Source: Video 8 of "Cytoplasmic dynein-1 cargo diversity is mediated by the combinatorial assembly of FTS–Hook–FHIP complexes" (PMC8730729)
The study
Dynein carries many different cargos toward the minus ends of microtubules. The authors study the adaptor complexes made of FTS, a Hook protein (Hook1, Hook2 or Hook3) and a FHIP protein, using proximity labelling, purified proteins and live imaging of human cells, to ask how dynein is linked to particular cargos.

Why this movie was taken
It is one of a set in which each of the three Hook proteins is imaged together with a Rab GTPase. Human U2OS cells were transiently transfected with EGFP-Rab1A, a small GTPase that works in ER-to-Golgi trafficking, and HaloTag-Hook1, labelled with the far-red dye JF646. No other treatment is stated. Left panel: Rab1A (grey). Middle: Hook1 (grey). Right: merge, Rab1A green and Hook1 magenta; overlap would look white. Spinning-disk confocal, a single plane, with the two channels taken by triggered acquisition about every 0.5 s; the printed clock runs from 0.00 to 29.68 s. Scale bar 5 µm.

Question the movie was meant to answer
To what extent, if at all, do the Rab1A and Hook1 signals coincide in the cell, including on structures that move?

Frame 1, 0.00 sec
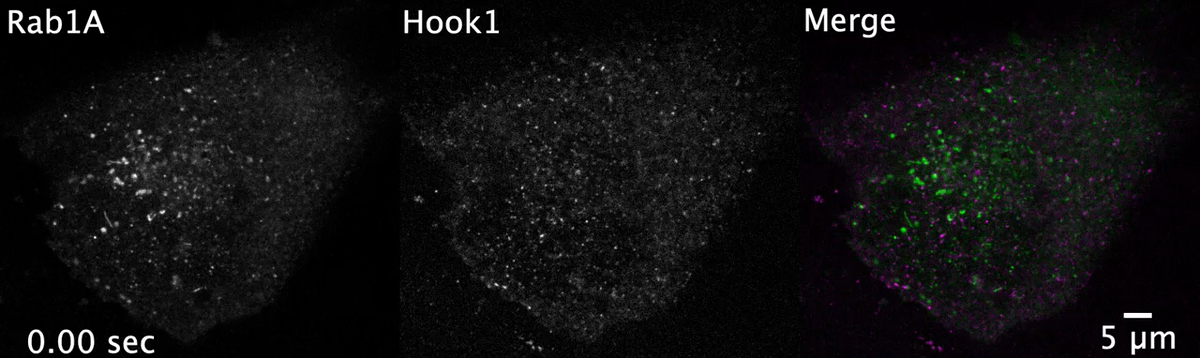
Dynein walks toward microtubule minus ends, which in a cell like this mostly gather near the centrosome and Golgi. It moves long distances only when an adaptor joins it to dynactin. Hook1 is one such adaptor: its N-terminal half engages dynein-dynactin, while its C-terminal region binds FTS and a FHIP protein, which are thought to select the cargo membrane. Rab1A in its GTP-bound form sits on ER-to-Golgi carriers and Golgi membranes, while its GDP-bound form is held soluble by GDI. ER-to-Golgi carriers are known dynein cargo, so the test is whether Hook1 rides on them.

At the start, Rab1A marks bright puncta and short tubules crowded into one part of the cell, probably Golgi elements and nearby carriers, with smaller puncta further out and a diffuse haze that fits a soluble pool. Hook1 instead forms small, dim puncta across the whole cytoplasm, some of the brighter ones near the cell margin, over its own diffuse background. It does not concentrate on the Rab1A cluster, and the merge shows largely separate puncta with little obvious white. The two proteins therefore appear to occupy mostly different structures. Chance overlap is possible among so many spots, and one frame cannot show which are moving, so shared movement will be the stronger test.

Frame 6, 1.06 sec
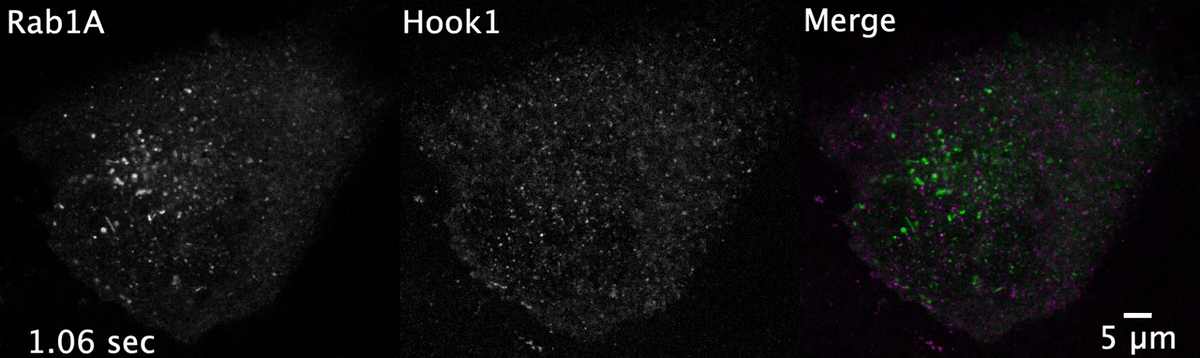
Rab1A membranes already separate into resting and moving ones over this second, while Hook1 follows neither clearly. The larger Rab1A puncta hold their places in the crowded region, as expected if many are Golgi elements or carriers pausing between runs. A tubule about 4 µm long, lying beside a bright punctum, instead slides about 0.9 µm along its own length. That is close to motor speed, so it is probably a carrier being pulled along a microtubule. No Hook1 focus travels with it.

Hook1 has a mixed population. Some puncta stay put through the whole interval, while others fade or are replaced at new positions within half a second. The stable ones are probably bound to a membrane or the cytoskeleton. The short-lived ones could be small assemblies diffusing, moving out of the plane or rising briefly above the noise, and they are too crowded to match into tracks.

Most signals stay separate, but one Rab1A punctum toward the upper cell margin has Hook1 at the same spot throughout. Because it stays still, it could be a real association or two structures lying close together. The test will be whether both move if one does.

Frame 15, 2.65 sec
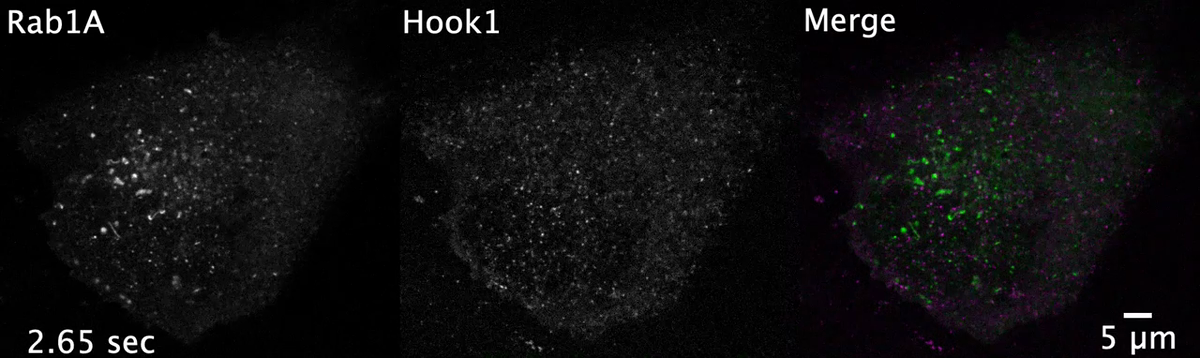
Rab1A now leaves the one spot it shared with Hook1. The punctum near the upper margin starts to move after about 1.6 s and has gone about 1 µm by 2.65 s, while the Hook1 focus stays at the original place. The earlier overlap was therefore more likely two structures lying close together than Hook1 bound to that carrier. The tubule beside the bright punctum also keeps sliding, by about 1.5 µm, again without a Hook1 focus.

Hook1's longer-lived puncta look anchored instead. The brightest one below the Rab1A cluster stays within a fraction of a micron. Another, beside the cluster, brightens in place by roughly a third, as Hook1 recruitment or a structure settling into the plane would do. Neither clearly coincides with a bright Rab1A punctum, and dimmer puncta keep turning over.

Dynein moves roughly 1 µm/s, so a sustained run should show. In other cells, though, uninterrupted dynein-driven runs of endosomal vesicles last only about 0.6 s on average (PMC10798859), so brief ones could pass between frames here.

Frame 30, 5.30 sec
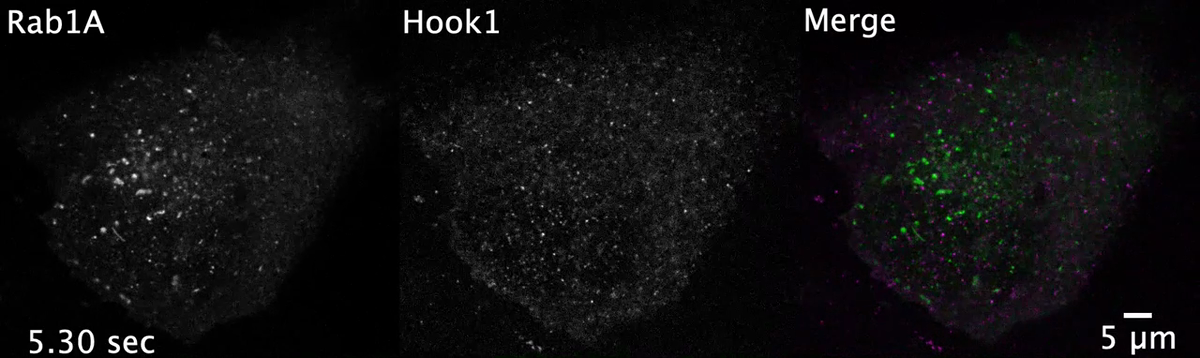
Rab1A now gives a clear transport run, and Hook1 stays behind. The carrier that left the shared spot near the upper margin travels a further 3.3 µm along the margin in 2.65 s, about 1.3 µm/s, which is motor speed. No Hook1 focus moves with it, and the Hook1 focus it left remains in place. The tubule slides about another micron and then stalls near 3.7 s, perhaps because its motors pause or meet resistance; it bends slightly as it does so. The large cluster structures hold position.

Hook1's brighter puncta remain tethered. Several, including the bright one below the cluster, keep their places to within a few tenths of a micron. The one beside the cluster peaks near 3.2 s and has dimmed by 4.77 s without shifting, so its earlier brightening is weak evidence for lasting recruitment; exchange at a fixed site, small axial movement or noise would look similar. Dimmer puncta still turn over too quickly to track. For this moving carrier, at least, separation from Hook1 is now tested rather than assumed.

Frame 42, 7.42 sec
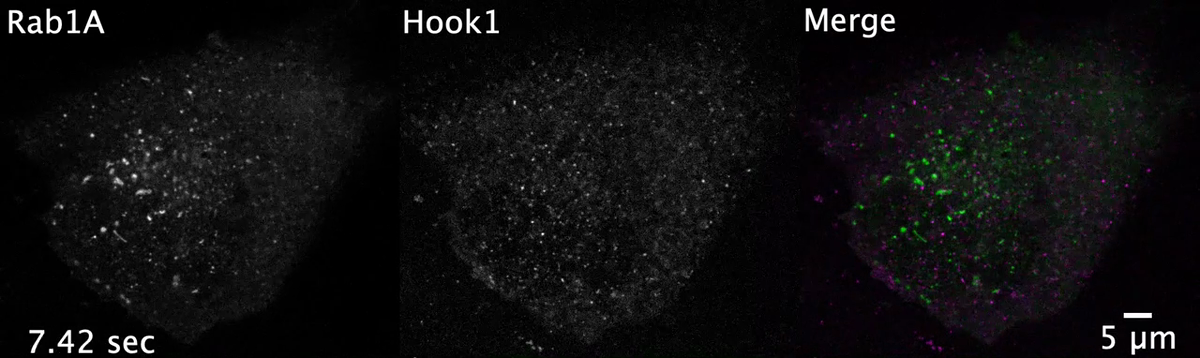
Rab1A's carrier near the upper margin reverses. After turning at about 5.3 s it comes back some 2.2 µm along nearly the same path in 2.1 s, still without a Hook1 focus. Such a switch suggests that opposing motors share the membrane; dynein and kinesins are both known to act on ER-to-Golgi carriers (PMC4021352). The tubule is paused, moving only about 0.3 µm, and the large cluster structures barely change.

Hook1 starts a movement of its own. A focus between the cluster and the nearest cell margin sits still until 6.36 s, then steps about 1 µm away from the cluster by 7.42 s, with no Rab1A punctum on it. Another, far from the cluster, shifts about 1.3 µm over the same second. Sudden release from a fixed site followed by directed steps would fit a motor engaging.

Most lasting Hook1 sites remain tethered: the bright punctum below the cluster keeps its place and nearly all its intensity. They may belong to another compartment. Other work finds Hook1 on vesicles carrying endocytosed EGF receptor (PMC10798859), but nothing here identifies the membrane.

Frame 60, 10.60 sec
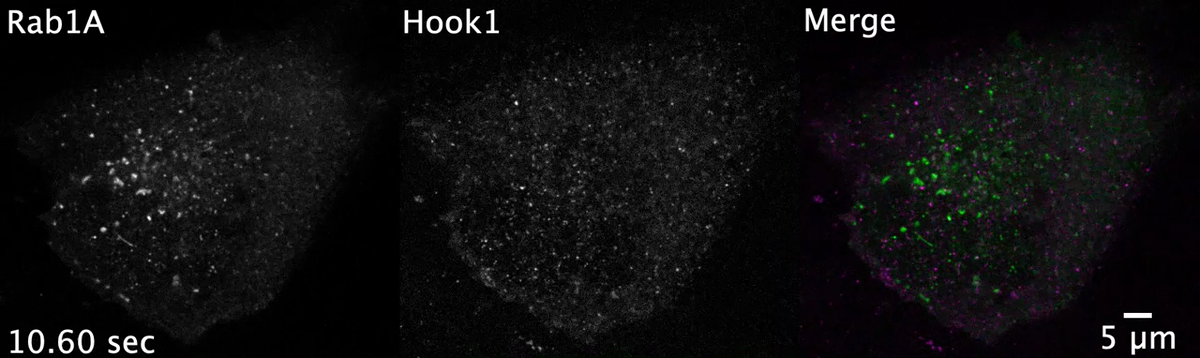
Hook1 makes a sustained run, and Rab1A is not on it. The focus that left its fixed site just before this interval travels about 6 µm more, at nearly 2 µm/s, directly away from the Rab1A cluster toward the nearest margin, and can be followed to about 10.6 s. Its straightness and speed fit motor transport. If minus ends gather near the cluster, this would be outward travel and so probably a kinesin, but microtubule polarity is not marked.

Rab1A's carriers move without Hook1. The one near the upper margin continues back to its starting place by 8.48 s, briefly meeting the Hook1 focus that never left, and then passes on. The tubule resumes after about 9.5 s, sliding roughly 1.2 µm in the whole interval. A different Hook1 focus drifts about 1.6 µm after 9.01 s and by 10.60 s lies on a large stationary Rab1A structure, either docking or chance.

Other Hook1 sites prove finite. The bright punctum below the cluster dims, and one well away from it is lost between 9.54 and 10.07 s without a track. A close pair stays nearly in place.

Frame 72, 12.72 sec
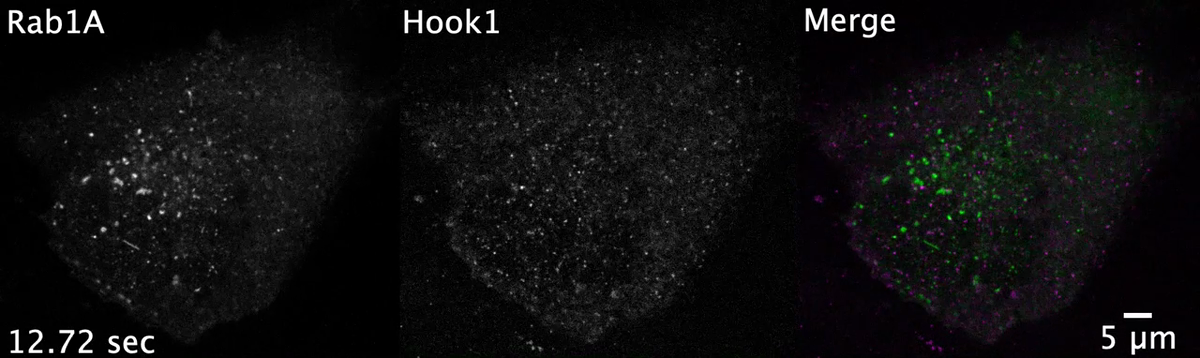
Hook1 now offers a lasting overlap with Rab1A, though on a structure that is not moving. The focus that drifted onto a large Rab1A structure by 10.60 s stays there through 12.72 s. This could be a Hook1-bearing vesicle docking on a Golgi element or paused carrier. With so many foci in the area, it could equally be one structure lying above the other.

Elsewhere Hook1 keeps its strongest foci anchored while losing protein from some of them, or while those structures drop out of the plane. The focus near the upper margin stays fixed but is clearly dimmer by 12.72 s, whereas another, among the bright Rab1A structures, holds both place and most of its brightness. Because one fades while the other does not, bleaching or focus drift across the whole cell is an unlikely sole cause. In the close pair, one member is lost by 12.19 s.

Rab1A's lower tubule, moving again, slides about 1.6 µm in 2.1 s without a Hook1 focus. The short tubule above the cluster is now drawn out into a distinct tail, probably by a motor. The larger structures stay put, and no joint run is evident.

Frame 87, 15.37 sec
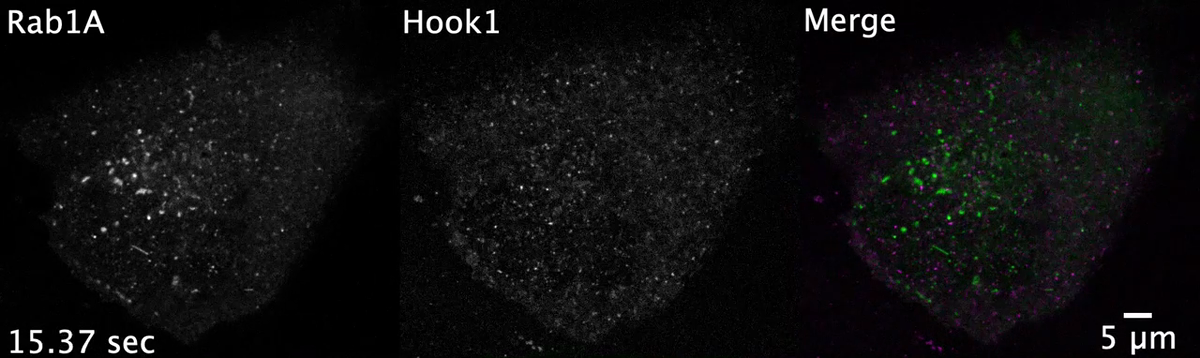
Rab1A's lower tubule keeps gliding, about 1.7 µm along its own length over 2.65 s, at roughly the 0.6 to 0.7 µm/s it resumed after its pause. It holds its length and brightness, so the whole membrane is being carried rather than stretched. Gradual movement along the axis suggests a motor pulling it along a microtubule, but microtubule polarity is not marked, so dynein and kinesin cannot be told apart. Hook1 is no brighter on the tubule than beside it, which argues against enrichment on this carrier, though a few copies could be missed. The tubule above the cluster becomes more curved without travelling, probably from a pull on part of its membrane.

Hook1 keeps its strongest focus, among the Rab1A structures, in place throughout. The focus that lay over a large Rab1A structure fades after about 14 s, while another appears about 1 µm to its side at 14.31 s and is bright by 15.37 s. The overlap thus lasted some 3.5 s and ended without the Rab1A structure moving, which leaves docking and chance both possible. I see no joint run.

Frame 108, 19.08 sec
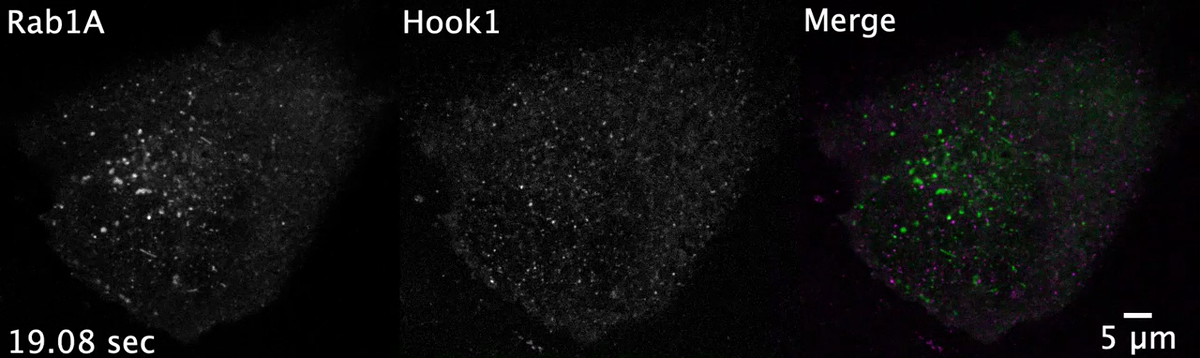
Rab1A's carriers keep moving while Hook1 shows no sign of riding on them. The lower tubule slides another 1.7 µm over 3.7 s, now nearer 0.5 µm/s, and its Rab1A signal stays steady, so it has slowed without losing its coat of Rab1A. A second, shorter rod, far from the cluster near the opposite margin, travels about 4 µm between 15.37 and 18.55 s, roughly 1.3 µm/s. A third, at the edge of the cluster, stretches into a rod and begins to leave from about 18 s. None carries a distinct Hook1 focus, so these runs add moving membranes to the case for separate residence. Larger Rab1A structures stay put, and the curved tubule above the cluster becomes fainter and thinner.

Hook1's two strongest foci near the cluster hold their positions. One keeps its brightness. The other, which appeared beside a large Rab1A structure, is brightest around 16 to 17 s and somewhat weaker by 19.08 s. Recruitment and loss at a fixed site or slow passage through the plane would both give this. Joint transport remains unseen.

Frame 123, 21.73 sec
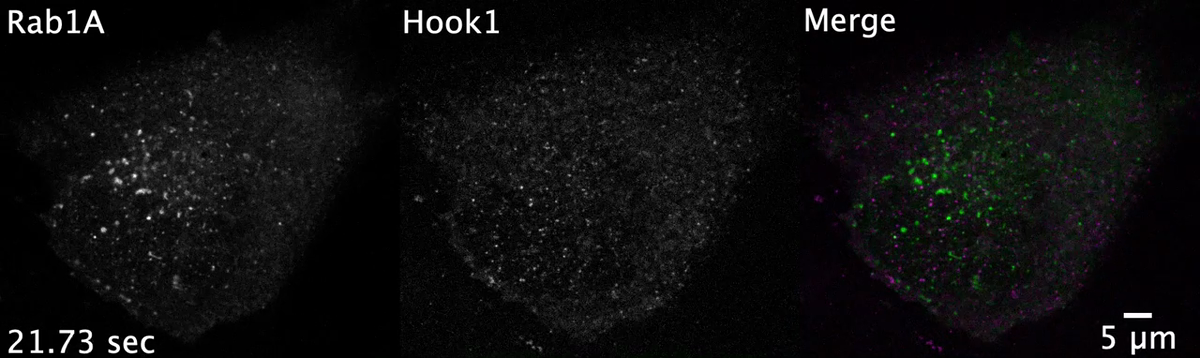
Rab1A makes its fastest run so far, and Hook1 is not on it. The rod leaving the edge of the cluster skirts the cluster's upper side for about 5 to 6 µm between 19.08 and 21.73 s, near 2 µm/s, thinning as it goes. Such a speed and a smooth curved path fit motor transport along a bent microtubule. No Hook1 focus follows it. The lower tubule slides only about 1.2 µm and from about 21 s shortens and bends, as if its front has stalled or met a crossing track while its rear still moves. The tubule above the cluster becomes more distinct and kinked again, so its earlier fading was more likely tilt or focus than lasting Rab1A loss.

Hook1's strongest lasting focus, near the bright Rab1A structures, holds position throughout. A neighbour weakens steadily while drifting less than a micron and is much fainter by 21.73 s, with no exit track; unbinding or axial movement would fit. Moving Rab1A membranes and lasting Hook1 sites thus continue to be different structures, although dim or rare association remains possible.

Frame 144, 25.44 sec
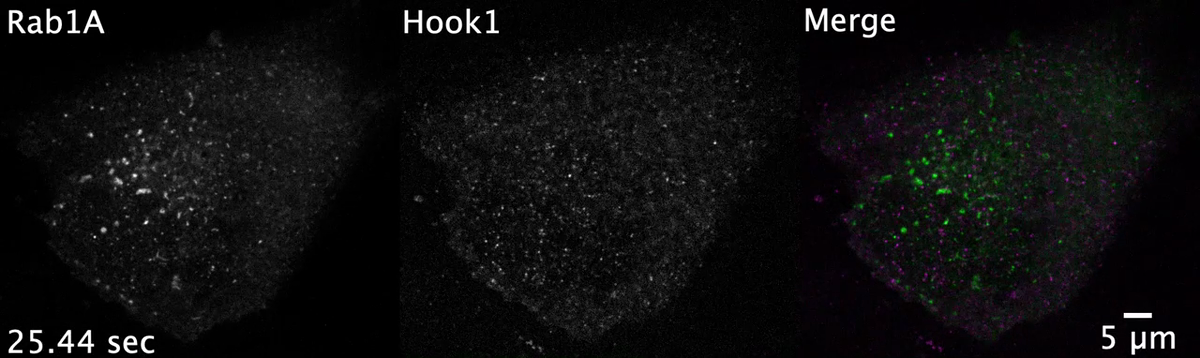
Hook1 gains a new tethered site while Rab1A makes another run elsewhere. In the side of the cytoplasm away from the Rab1A cluster, a bright Hook1 focus appears by 22.79 s with no clear track leading to it, then stays within a fraction of a micron through 25.44 s. Such an abrupt start followed by 2.65 s of near immobility suggests several Hook1 copies on a structure that docked there or entered the plane; rapid recruitment could look the same. Rab1A is only diffuse around this site, so the structure is probably not a Rab1A-rich carrier. Another focus, next to the cluster, stays fixed as its brightness varies.

Rab1A sends a dim rod along the lower cell margin from about 23.8 s, covering roughly 4 µm in 1.6 s, fast enough to need a motor. No bright Hook1 focus accompanies it. The lower tubule stops gliding and folds: a second arm rises from it by about 24 s, leaving a branched shape, as if motors on crossing microtubules pull its ends apart. The upper tubule becomes more compact. No joint run is evident, so separate residence remains the better reading.

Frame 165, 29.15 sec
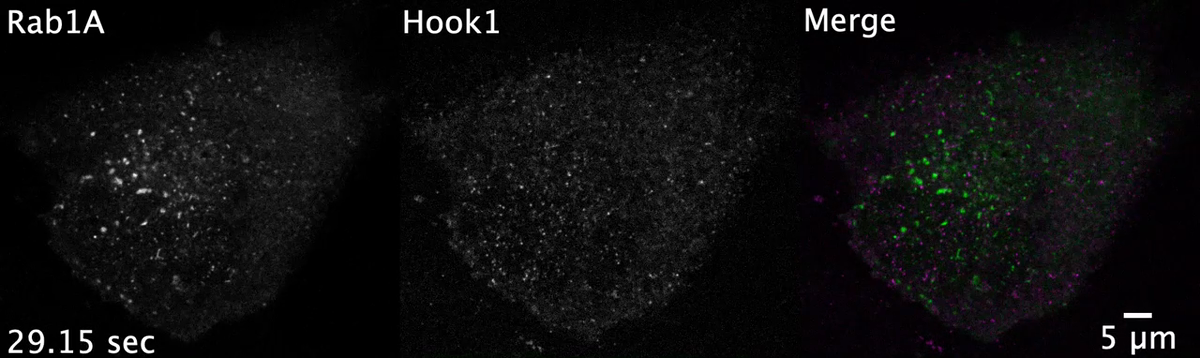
Hook1 makes a second short run of its own within the Rab1A-rich region. A focus there moves about 1.7 µm in 1.6 s, near 1 µm/s, and is lost after 27.03 s. It passes Rab1A structures, but none travels with it. Rab1A in turn runs without Hook1. The dim rod along the lower margin continues for about 3 µm before fading near 27.5 s, and a punctum above the cluster moves nearly 4 µm by 28.09 s. Each protein thus moves on its own carriers, a stronger argument for separate cargos than the resting puncta gave. The lower tubule keeps its branched shape, and the larger Rab1A structures remain fixed.

The Hook1 focus that appeared on the side away from the cluster flickers, is still visible at 27.03 s and is not distinct afterwards, giving it a life of about 4 s. With no exit track, Hook1 probably unbound or the structure left the plane. The focus next to the cluster dims and then brightens again at the same spot by 28.09 s. A second, about 1.7 µm from it, becomes distinct at 27.56 s and stays put, more like local recruitment or arrival from another depth.

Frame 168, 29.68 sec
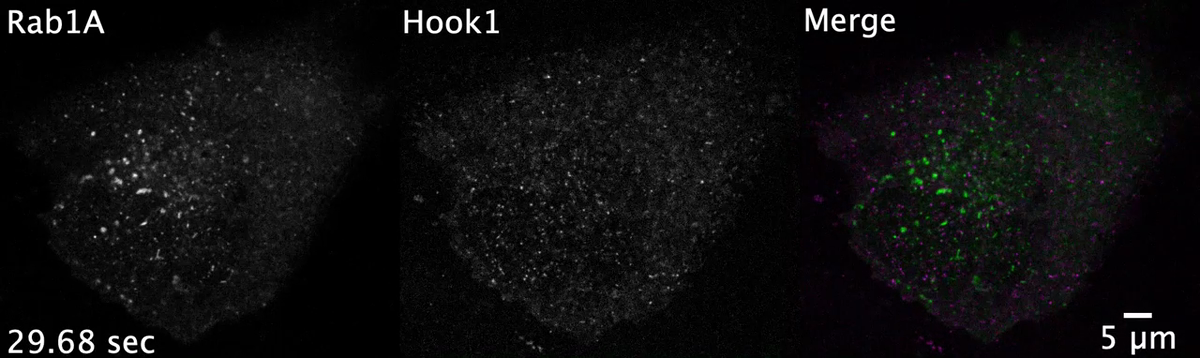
Hook1 stays on its tethered sites through this last half-second. Most of its brighter foci, including two near the upper margin and the one next to the Rab1A cluster, keep their places, while smaller puncta flicker as before. The large Rab1A structures and the branched tubule are also unchanged, and neither population gains clear overlap with the other.

The balance of the movie is that both proteins move, but not together. Rab1A tubules and rods ran for several micrometres without a Hook1 focus, and the few Hook1 foci I could follow ran without Rab1A. Another Hook, or a different adaptor, could link Rab1A membranes to dynein, and kinesins could account for some of the runs. What Hook1 carries when it moves is not shown. Both proteins are introduced by transfection, so extra Hook1 might also outnumber its endogenous FTS and FHIP partners, adding to the diffuse pool and hiding weak binding.

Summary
Dynein walks toward microtubule minus ends, and Hook adaptors activate it by joining it to dynactin. FTS and FHIP partners are thought to choose Hook's cargo membrane. Rab1A-GTP marks ER-to-Golgi carriers and Golgi membranes.

From 0.00 to 29.68 s, Rab1A kept a crowded cluster of nearly fixed structures, probably Golgi elements and paused carriers, while other Rab1A membranes moved. One tubule about 4 µm long slid some 11 µm by 21.73 s, pausing from about 3.7 to 9.5 s, then bent and became branched; it is still there at the end. A carrier near the upper margin ran about 4.3 µm between 1.6 and 5.3 s, reversed and returned by 8.48 s. Shorter rods ran at about 1.3 to 2 µm/s in later intervals.

Hook1 formed small puncta throughout the cytoplasm over a diffuse pool. The brightest held position for seconds, often changing brightness in place, and dimmer ones turned over too fast to track. A few moved: one ran about 7 µm from 6.36 to 10.6 s, away from the Rab1A cluster, and another about 2.3 µm from 24.91 to 27.03 s.

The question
Rab1A and Hook1 coincide little. Of the 150 brightest Rab1A spots per frame, about 5.5% lay within 0.4 µm of one of the 150 brightest Hook1 spots, against 3.3% after shifting one channel. The fine-scale correlation of the two signals is about 0.09. In companion movies the same measure is about 0.58 for Hook1 with Rab5B, 0.58 for Hook2 with Rab1A and 0.22 for Hook3 with Rab1A, so strong overlap would have been detected. Moving structures do not coincide visibly either. Hook1 on the sliding tubule equals its surroundings, the carrier near the upper margin left its overlapping Hook1 focus behind, and the Hook1 runs carried no Rab1A. One Hook1 focus lay over a stationary Rab1A structure from 10.60 to about 14 s, which could be docking or chance.

The movie therefore supports separate residence and separate transport in this one cell. A weak excess over chance remains, so dim, brief or rare association is possible.

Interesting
1. Hook1 foci stay fixed while their brightness changes. Hook1 may exchange at anchored sites, or structures may bob through the plane. I am moderately sure of the tethering and unsure of its cause, because static spots outside the cell outline also flicker, though generally less, and some foci could be stuck dye. Fast volume imaging, photobleaching of single foci and an untransfected dye control would separate these.

2. A Rab1A carrier reverses direction on nearly the same path without Hook1. Dynein and kinesins both act on ER-to-Golgi carriers (PMC4021352), so opposing motors on one membrane could explain it. I am sure of the reversal and unsure of the motors. Marking microtubule plus ends, and acutely inhibiting dynein or depleting kinesin-1, would test this.

3. Hook1 runs without Rab1A, once outward from the Rab1A cluster at about 1.6 µm/s. If minus ends lie near the cluster, a kinesin pulled that cargo; the related HOOK3 binds the kinesin KIF1C as well as dynein (PMC11996680). The cargo may be endosomal, since Hook1 overlaps Rab5B in the companion movie. Both are guesses here. Tagging endogenous Hook1 and imaging it with Rab5, FHIP proteins and a plus-end marker would test them.

